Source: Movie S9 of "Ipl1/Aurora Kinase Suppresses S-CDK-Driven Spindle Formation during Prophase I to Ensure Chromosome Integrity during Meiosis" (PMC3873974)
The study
The authors ask how Ipl1, cyclin-dependent kinase and the polo kinase Cdc5 affect spindles in meiotic cells held in prophase I, including cells arrested by the DNA damage response because they cannot repair meiotic double-strand breaks.

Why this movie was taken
It belongs to a set testing the role of Cdc5. The caption gives dmc1Δ (repair-defective, arrested) with Cdc5 depleted in meiosis (cdc5-mn), Ipl1 not depleted, filmed from about 8 h in meiosis; the paper's figure legend assigns movie numbers inconsistently, so the genotype is not fully certain. Live cells in a microfluidic chamber, maximum intensity projections. Top left: H2B-mCherry (DNA, label W=594). Top right: Tub1-GFP (tubulin, W=523). Bottom right: merge, H2B magenta and tubulin green. Bottom left: empty except for the 5 µm scale bar. 17 frames, printed clock 0 to 4 h, so about 15 min apart if evenly spaced.

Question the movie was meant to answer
What do the tubulin signal and the nuclei do over these hours in arrested cells lacking Cdc5?

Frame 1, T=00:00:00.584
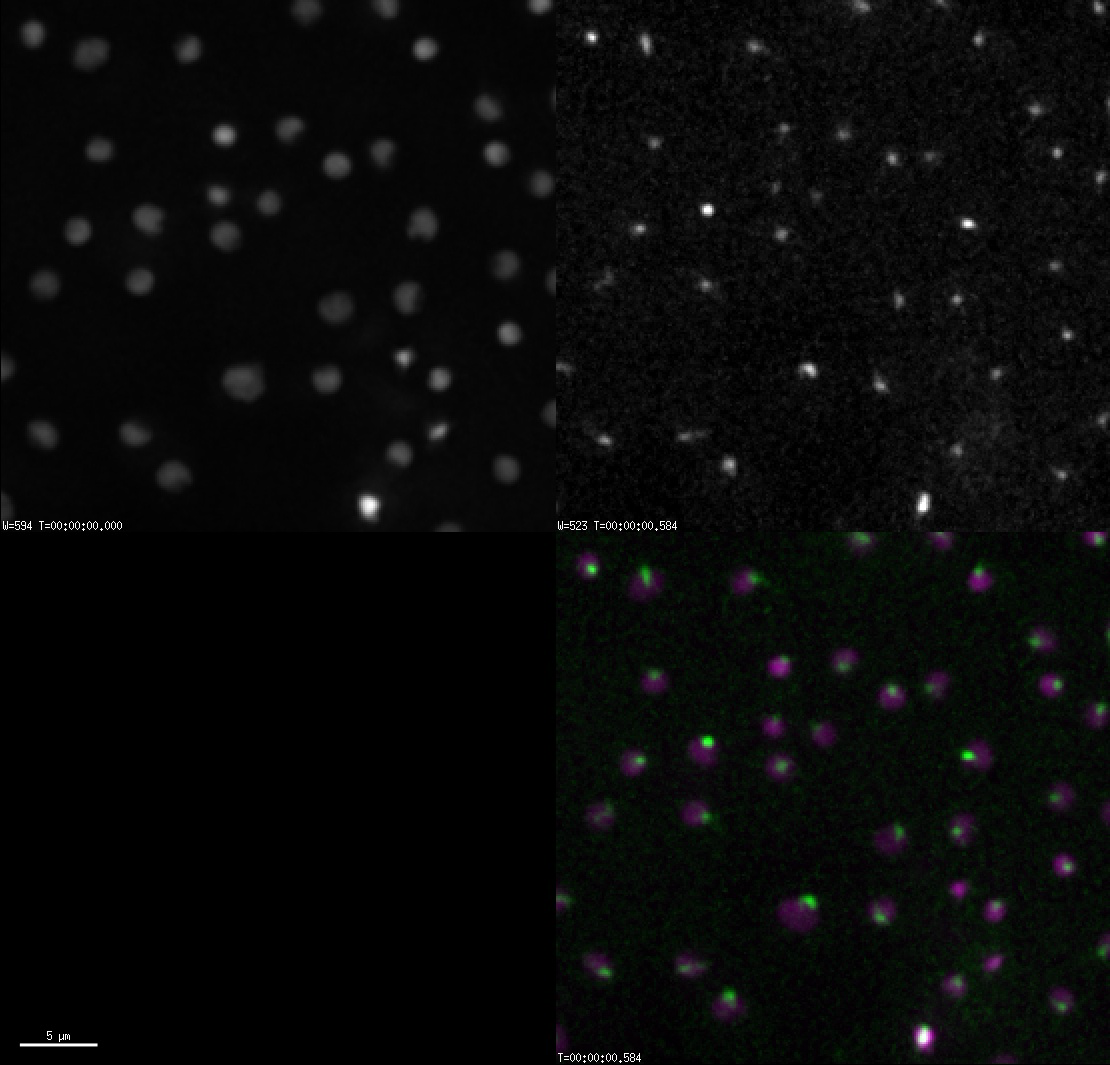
These budding yeast cells are held in meiotic prophase I, after DNA replication and before the first division. Yeast keep the nuclear envelope intact, and all their microtubules grow from spindle pole bodies embedded in it. In prophase the duplicated pole bodies normally stay side by side. Exit requires the transcription factor Ndt80, which induces Cdc5 and the M-phase cyclins, and the poles then separate into a bipolar spindle. Without Dmc1, meiotic breaks stay unrepaired and the checkpoint restrains Ndt80. If the caption's genotype is right, Cdc5 is also depleted while Ipl1 remains, so the movie probes whether the poles stay together without the polo kinase.

The cells currently look arrested: H2B marks single, rounded nuclei about 2 µm across, with no separated chromatin masses. Most carry one compact tubulin focus, often at the nuclear edge, as expected for a microtubule array at unseparated poles. A few foci are brighter or slightly elongated, possibly because of larger arrays or very short spindles, which these projections cannot distinguish. No long spindle is evident. One nucleus is condensed and intensely bright in both markers, so that cell is probably dying and a poor guide to the arrest.

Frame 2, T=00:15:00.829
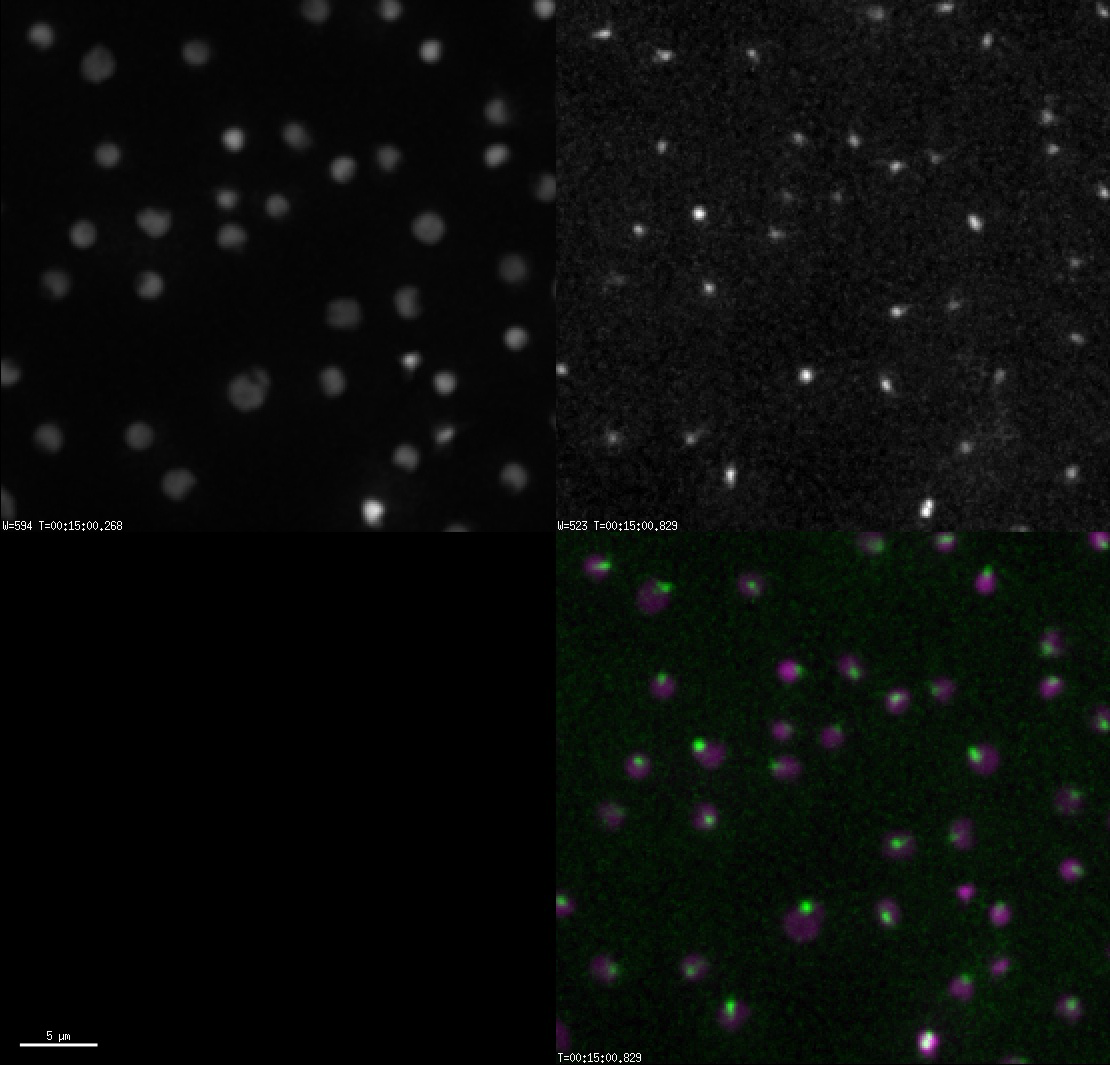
The arrest holds over these 15 minutes: every nucleus that can be followed stays single, and no cell builds a long spindle. The microtubule arrays are nevertheless mobile. In several cells the tubulin focus now sits at a different point on or over the nucleus, so the pole bodies have probably moved with a turning nucleus or along its envelope. Prophase nuclei in yeast are known to be stirred by actin-driven telomere movements, which could also explain the changing notches in some H2B outlines, although 15-minute sampling cannot resolve such motion.

The brightest foci persist in the same cells, several with large nuclei, suggesting lasting differences in array size. Their shapes fluctuate: the largest nucleus's elongated focus is now round, and a streak roughly 2 µm long in another cell is more compact. That fits microtubule turnover or reorientation better than progressive pole separation, though a tilted short spindle could look similar.

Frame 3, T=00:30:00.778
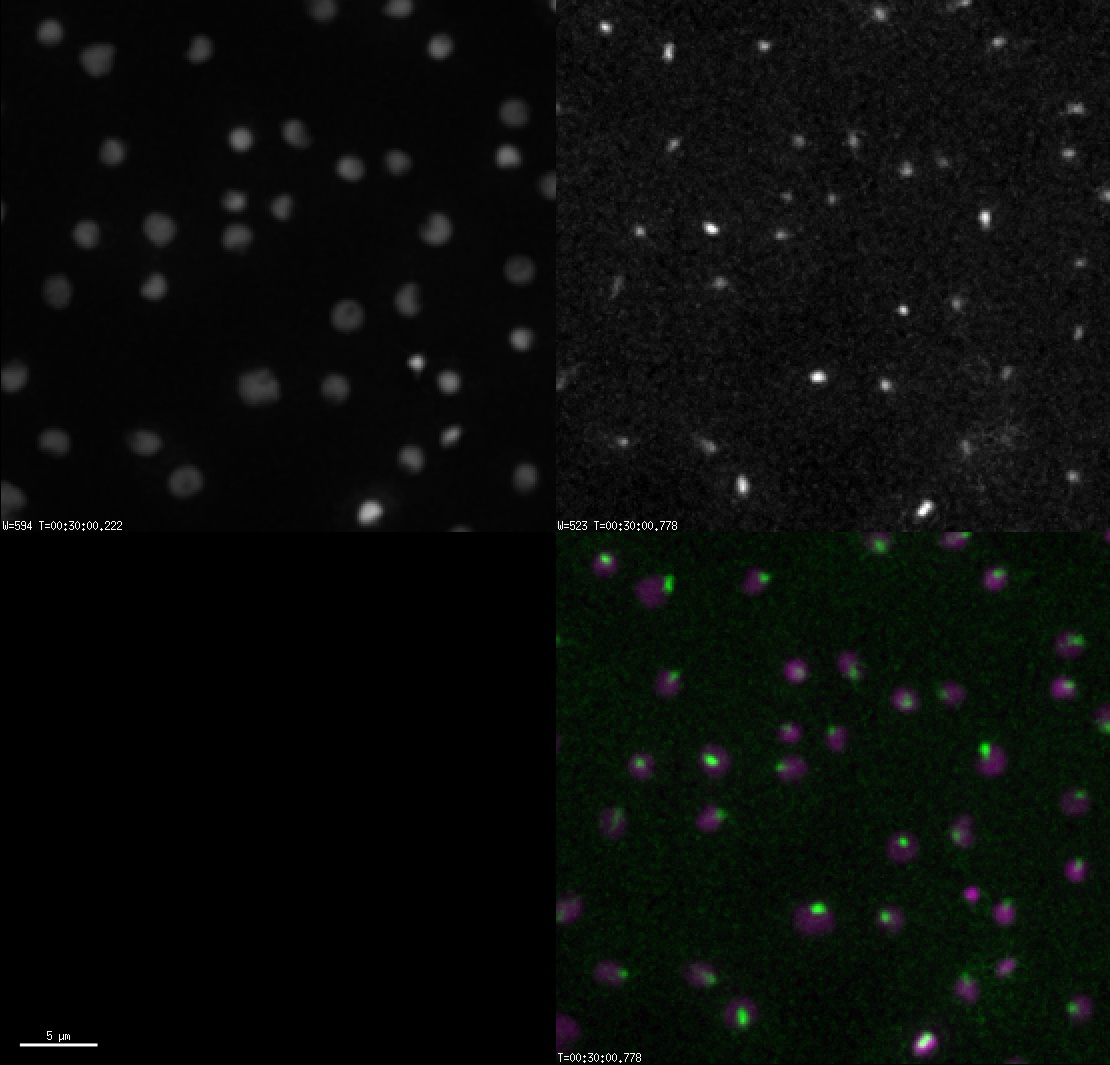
The cells remain in prophase arrest after another 15 minutes: H2B still marks one undivided chromatin mass per traceable cell, and none has a long spindle. The clearest change is in the few large nuclei with the strongest Tub1 signal. Their arrays are now mostly short bars just under 1 µm long, including one that was nearly round at the nuclear edge and now lies over the nucleus, and the largest nucleus's array, which has become oblong again.

These bars could be short bipolar spindles viewed at changing tilts as nuclei turn, or bundled microtubules from unseparated poles; only a pole-body marker would decide. One has lengthened slightly since the start, from about 0.8 to 1.0 µm, while the others fluctuate, so there is no general spindle growth.

Most other cells keep dim, compact foci, although one weak array now forms a faint streak across its nucleus, probably a reoriented or extended microtubule bundle. The lack of synchronous change argues against a population-wide exit from prophase.

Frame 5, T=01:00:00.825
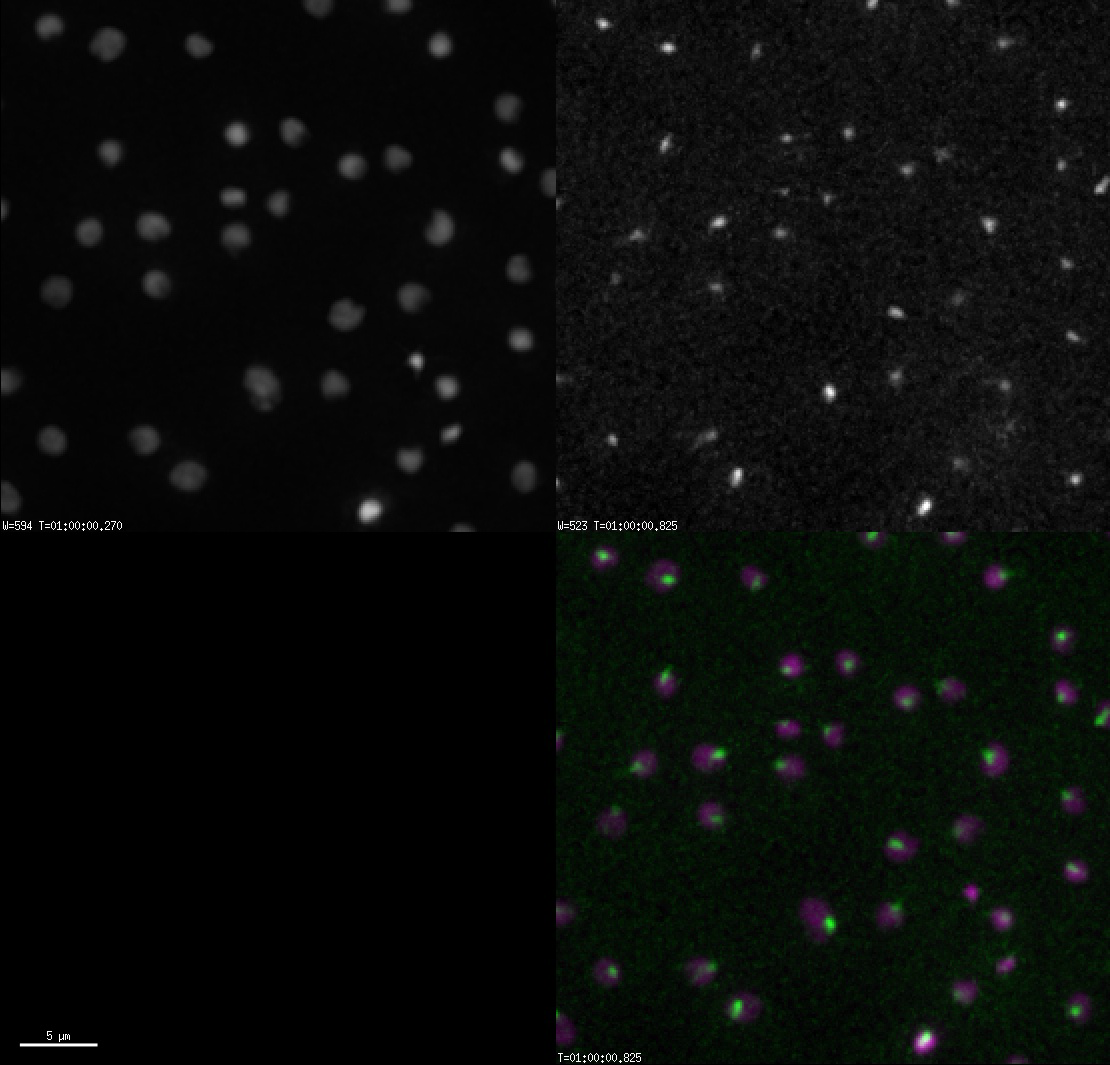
The cells are still arrested after another half hour: every nucleus I can follow carries one chromatin mass, and no spindle elongates. The microtubule arrays shift and change shape without any lasting trend. In the largest nucleus, the array has moved about 1 µm, roughly a quarter of the way round the nucleus, while the H2B outline has become longer and more lobed. In a second large nucleus the array crossed about 1.4 µm to the opposite edge within the last 15 minutes, and in a third the bar moved from the edge to lie over the chromatin. Probably these nuclei turn, or the pole bodies travel along the envelope.

Length also reverses. Another large nucleus's bar stretched from about 1.0 to 1.2 µm, then shortened again, while a compact focus in a neighbour dimmed and then became a short bar. The faint streak I noted earlier has shrunk to a weak spot, so it was transient, although another cell now has a similar dim streak. Tilting or microtubule turnover would explain these reversals. They argue against steady elongation, but not against stable, very short spindles in the brightest cells.

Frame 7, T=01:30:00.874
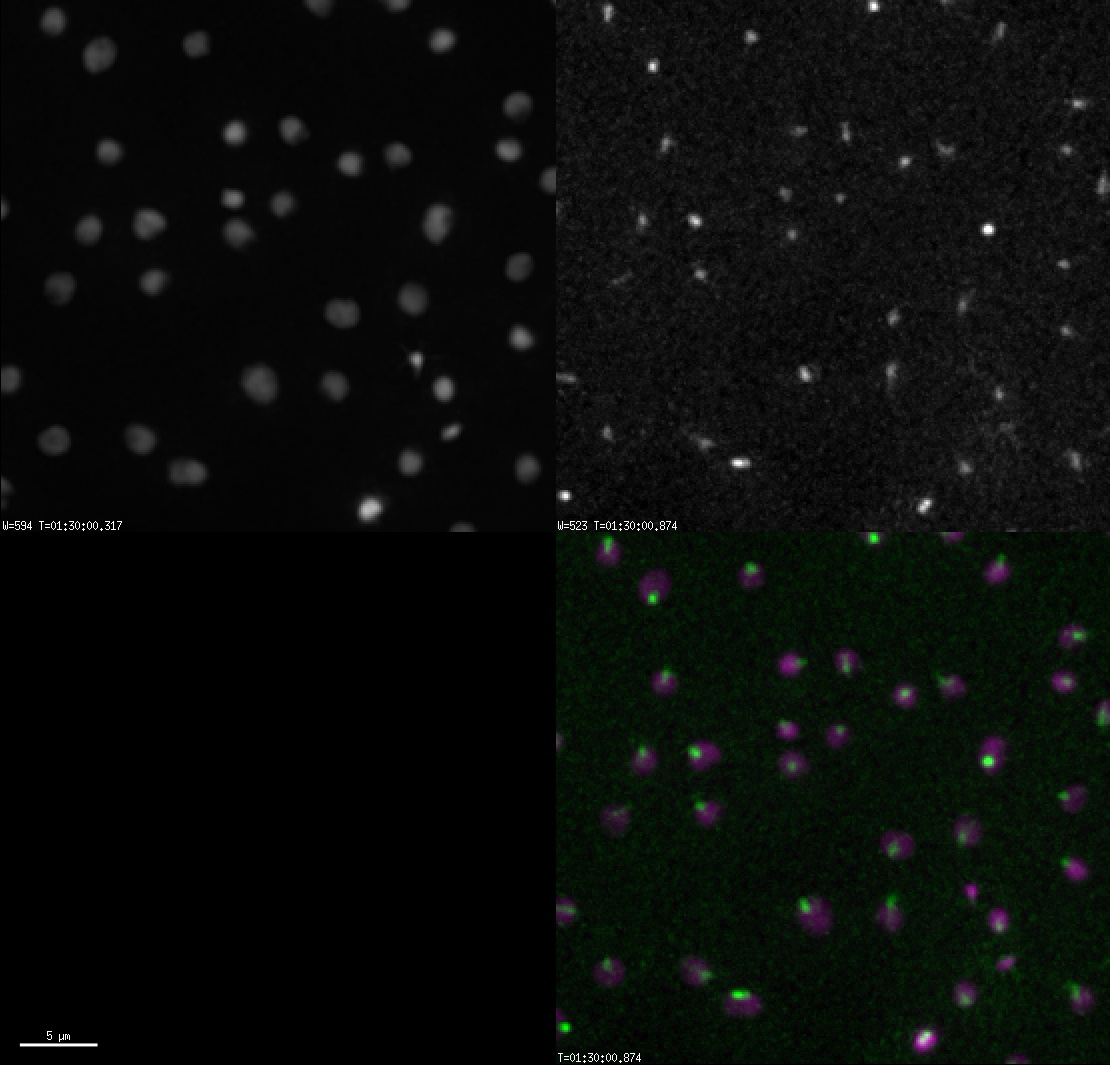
The cells stay in prophase arrest, each traceable nucleus keeping one chromatin mass, while the microtubule arrays keep moving around some nuclei. In the largest nucleus, the array sat at one edge until the last 15 minutes, then appeared nearly 2 µm away on the other side, dimmer, as the H2B outline became rounder. Two other large nuclei moved their arrays more than 1 µm between frames. The condensed, probably dying nucleus keeps its array almost fixed, so this movement is not stage drift; but several ordinary nuclei kept theirs nearly as still, so lack of movement does not by itself mark a failing cell.

One bright bar swung from upright to nearly flat at its nuclear edge while staying about 1 µm long. A short spindle or stiff bundle turning as a unit would do this. Two other bright arrays, recently bar-like or irregular, are now round; this fits end-on viewing or shortening.

Several weaker arrays form streaks, some extending past the H2B edge. These may be cytoplasmic microtubules, which could help pull the pole bodies around, though H2B does not mark the nuclear envelope.

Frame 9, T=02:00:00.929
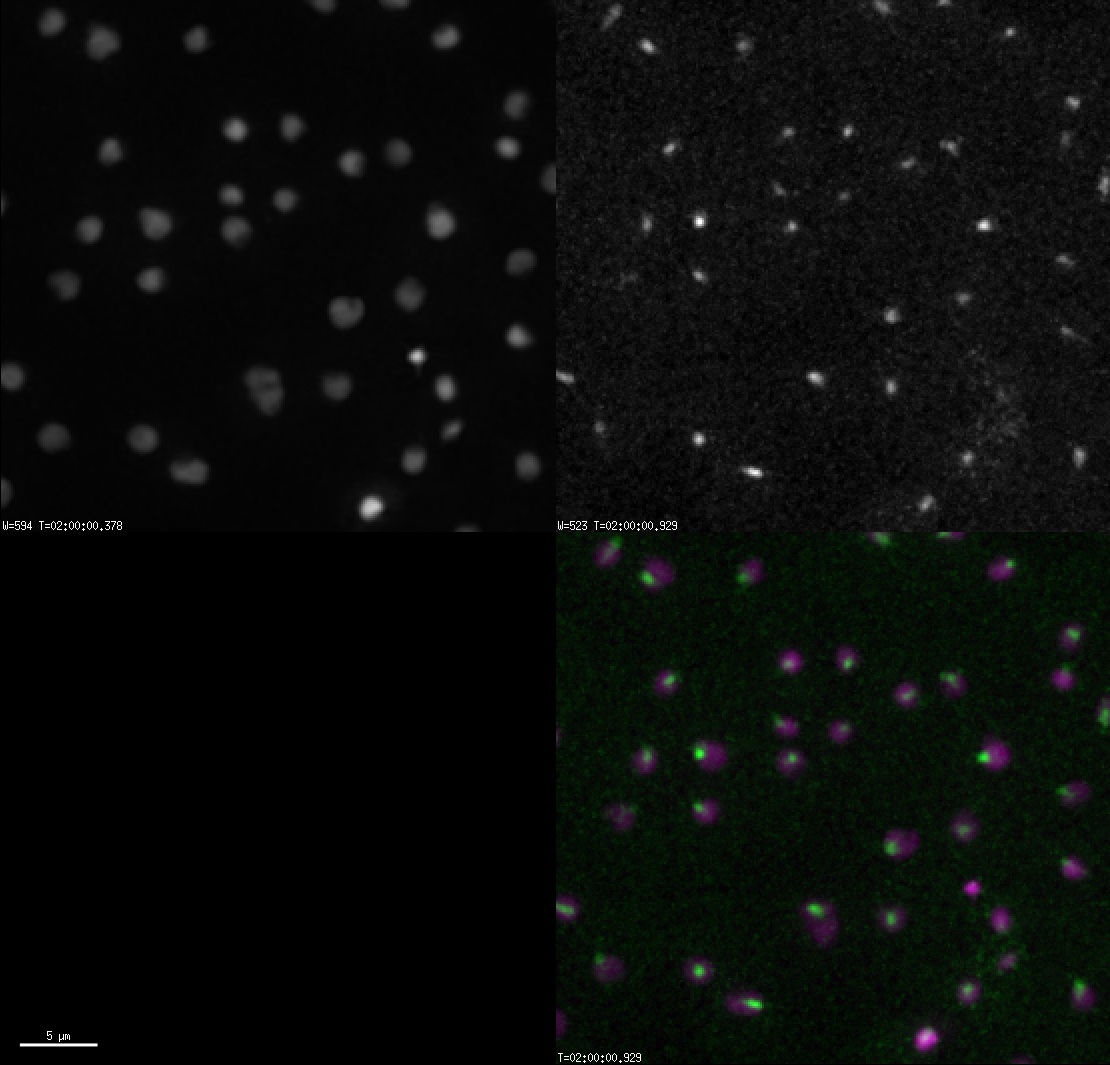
The cells remain in prophase arrest, with single nuclei and no long spindle, while their arrays keep moving. In the largest nucleus, the array was about 2 µm away at the far end after 15 minutes, where the H2B outline bulged, then returned as the chromatin became more deeply lobed. Force on the pole bodies or envelope probably both moves the array and deforms the nucleus; the lobes do not show chromosome segregation.

The brightest bar became a round spot, then reappeared about 1 µm long on the other side of its nucleus, again lying nearly flat. Its total Tub1 signal hardly changed, so a stiff short spindle or bundle tilting end-on explains this best, though shortening and regrowth remain possible. A streak in a neighbour became a compact focus over its nucleus and brightened, which could reflect a bundle gathering at the poles or viewed end-on.

One nucleus near the irregular, condensed ones has lost its distinct Tub1 focus against a grainy tubulin haze, while its H2B is unchanged. Microtubule disassembly is possible, as is defocus. The probably dying cell's array has lost about half its peak brightness.

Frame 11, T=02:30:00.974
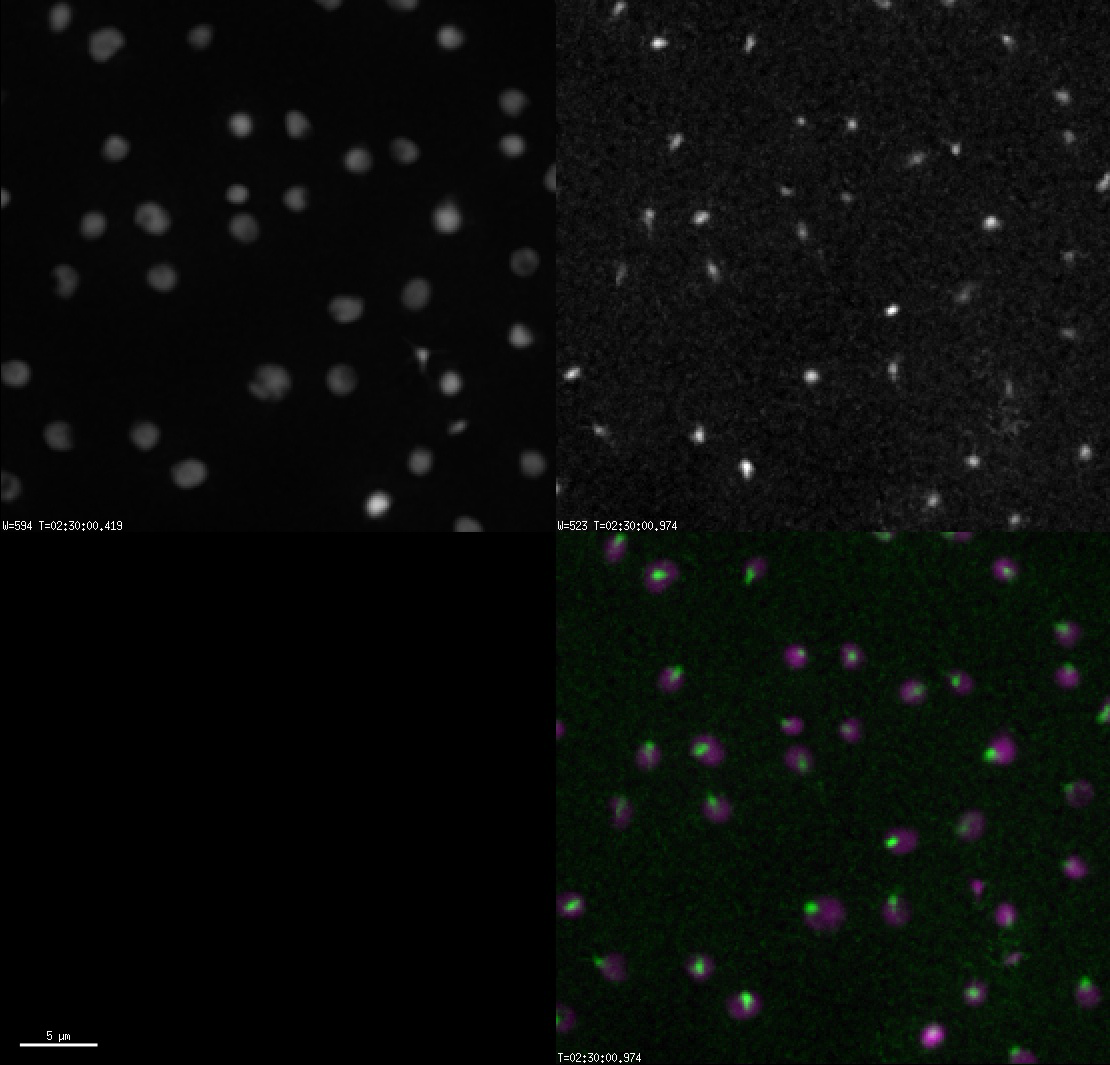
The prophase arrest continues: each traceable nucleus stays single and no cell elongates a spindle. Force on the nucleus still appears strong. In the largest nucleus, the microtubule array was first carried to the far side, where a thin H2B protrusion briefly extended beside it. It then returned more than 2 µm to the opposite edge, and the protrusion disappeared. This supports force drawing out chromatin near the array rather than segregation. In yeast prophase, actin-driven telomere movements are known to deform nuclei and the envelope this way [PMC8656277], although cytoplasmic microtubules pulling on the pole bodies could contribute.

The brightest bar turned by roughly a right angle while staying about 1 µm long, again favouring a stiff bundle or stable short spindle. Another large nucleus kept its array at one edge, so mobility varies between cells.

One small condensed nucleus looks smaller, dimmer and spiked, but other nuclei across the field change at the same times, so slight focus shifts explain this better than degeneration over these minutes. The nearby nucleus that lost its Tub1 focus now has a faint streak, weakening my suggestion of lasting microtubule loss.

